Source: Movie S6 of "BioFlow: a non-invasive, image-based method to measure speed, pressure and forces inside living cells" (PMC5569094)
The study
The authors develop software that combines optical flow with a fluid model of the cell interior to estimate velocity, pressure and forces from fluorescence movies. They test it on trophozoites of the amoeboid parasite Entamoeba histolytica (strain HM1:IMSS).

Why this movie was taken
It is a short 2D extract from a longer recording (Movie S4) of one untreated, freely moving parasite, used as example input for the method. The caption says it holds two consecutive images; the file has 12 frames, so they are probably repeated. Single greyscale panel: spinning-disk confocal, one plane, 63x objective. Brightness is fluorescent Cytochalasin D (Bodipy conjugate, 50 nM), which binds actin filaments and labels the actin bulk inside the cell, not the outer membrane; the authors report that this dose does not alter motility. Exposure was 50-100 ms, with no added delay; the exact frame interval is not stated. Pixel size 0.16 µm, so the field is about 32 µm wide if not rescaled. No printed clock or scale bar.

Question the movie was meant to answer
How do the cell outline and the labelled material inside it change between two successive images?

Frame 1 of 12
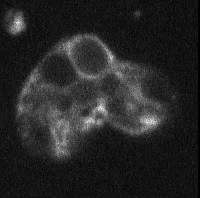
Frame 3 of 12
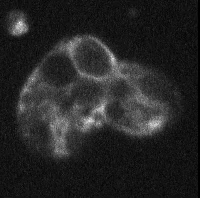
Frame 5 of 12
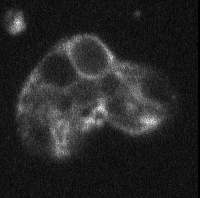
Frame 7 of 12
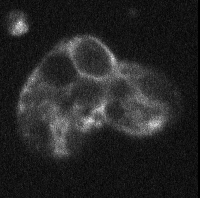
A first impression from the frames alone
The actin band at the bulge's base stays intact and moves forward while the bulge gains probe signal. The bulge extends by roughly 0.5 µm and its dim interior brightens. The oblique actin band behind it is neither dissolved nor left behind: it moves the same way and stays continuous. In the simplest bleb model the old cortex stays roughly in place and disassembles once the membrane leaves it. Here a detached cortex may be porous and pushed forward by the pressure drop across it, while cytoplasm or short actin filaments leak past. If so, the band's advance relative to the bulge edge would report how resistive the old cortex is. The loss of membrane contact is inferred, because the probe does not mark membrane.

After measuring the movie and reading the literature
Actin band moves as bulge fills, partly fading
In one crawling amoeba, the bright actin band behind a new bulge creeps outward while labelled material fills the bulge, but the band fades along part of its length, so this one-plane movie cannot show that an intact porous actin layer is being pushed forward.

The tests that would decide the mechanism, a membrane marker, an inert dye, a z-stack or bleaching of the band, do not exist for this recording. Everything below is one cell in one plane.

The clip holds two distinct images, matching frames 32 and 33 of Movie S4, so the moment can be placed in its sequence.

What is seen. A dim zone lies in front of an oblique bright band. Between the images its interior gains signal on two of three lines (18.6 to 27.6; 13.2 to 21.9) with steady background; the edge advances half a micron on one of three. The band pattern shifts down-right by 0.5-0.9 um, much of it along the band. Its front advances on three of three lines, but its peak on only one.

In Movie S4 the dim zone is nearly empty at frames 28-29 and fills by 34-36. Its signal had first fallen, from 22 to 10. From 29 to 33 the band front and the faint edge move outward together, 3.65-3.84 um apart. The lobe does not move rigidly: its lower rim hardly shifts. 'Intact' is only partly right: two of five positions along the band fade, one dips, two do not.

Repeats. A faint zone ahead of a bright band precedes filling in three of three protrusions of this cell, one judged by eye. The rimmed dark pocket and the fading are each found in one of three. In the other two the band stays bright or visible as filling starts, which speaks against rupture as a general step. Quiescent edges have gaps of 0.5-1.15 um, apart from one noise reading. No other cell was tested.

Explanation. I favour an ordinary bleb, at 55%: a zone opens ahead of the band, the band is carried outward, labelled cytoplasm follows. Detachment, rupture and leakage are inference. Focus change or material entering the plane is 25%; the authors compute inflow in this lobe on this pair, seemingly too slow to give the whole gain. A pushed porous layer is 15%. A constant gap also follows from shared movement, so it does not report cortical resistance.

Prior work. The source describes delamination, percolation through a porous cortex with a Darcy estimate, and local breakage. I opened Figs 1, 3, 6 and S1; Figs 2, 4, 5, S2 and S3 remain unopened. The nearest model opened treats the old cortex as porous and stiff, contracting slightly; Dictyostelium work describes its degradation. What remains new is one band, followed through one event: a small, descriptive addition.

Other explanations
1. Porous, largely intact cortex pushed forward with filaments leaking through: about 15%. For: 3 of 5 band positions do not clearly fade or recover, and in the other 2 protrusions the band remains visible while material lies beyond it. Against: 2 of 5 positions fade; band peak retreats on 2 of 3 S6 lines; a constant gap also follows from co-translation; no pressure or membrane reference.
2. Focus change or out-of-plane lobe: about 25% as main cause, probably a contributor. For: one plane; the authors compute positive out-of-plane flow in this lobe on this pair, up to 0.12 /s; it could also explain the fading. Against: that rate is about 1% per inferred 0.1 s step, against a 48-66% interior gain, though r is a regularised model term and not a direct intensity measure; faint zones recur in other directions.
3. Drift, gain, bleaching: <2%. Background and left cortex steady.
4. Vacuole wall rather than cortex: about 3% at frames 29-33; does confound frames after 35.

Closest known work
Nearest opened: PMC5569094 (source), same mechanism in words including a porous cortex and breakage; left as new is only the description of one band's position and partial fading in one event. PMC4632591 (passages opened): membrane on a porous cortex, old cortex assumed a stiff sphere that contracts slightly during expansion; here the band front moves outward. PMC12699424 (abstract and significance opened): Dictyostelium, new cortex forms and old one is completely degraded. PMC5986921 (opened, no match for 'bleb' or 'cortex'). PMC9037949 and PMC3989058 seen as search openings only. The micropipette study cited by the source (its ref 4) was not found and not read.

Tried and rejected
Readings of the band after S4 frame 35 (vacuole wall moves in). Edge numbers for the upward protrusion, S4 79-93 (bright debris on the line), so its faint dome is by eye only. Treating all S6 frames as time points (two images only). Drift and gain. One of 8 quiescent-control frames (S4 145) gave a spurious 6.9 um gap from noise at the threshold; the other 7 gave 0.5-0.8 um, and the left cortex 0.5-1.15 um. S9 and S10 viewed too coarsely to count.

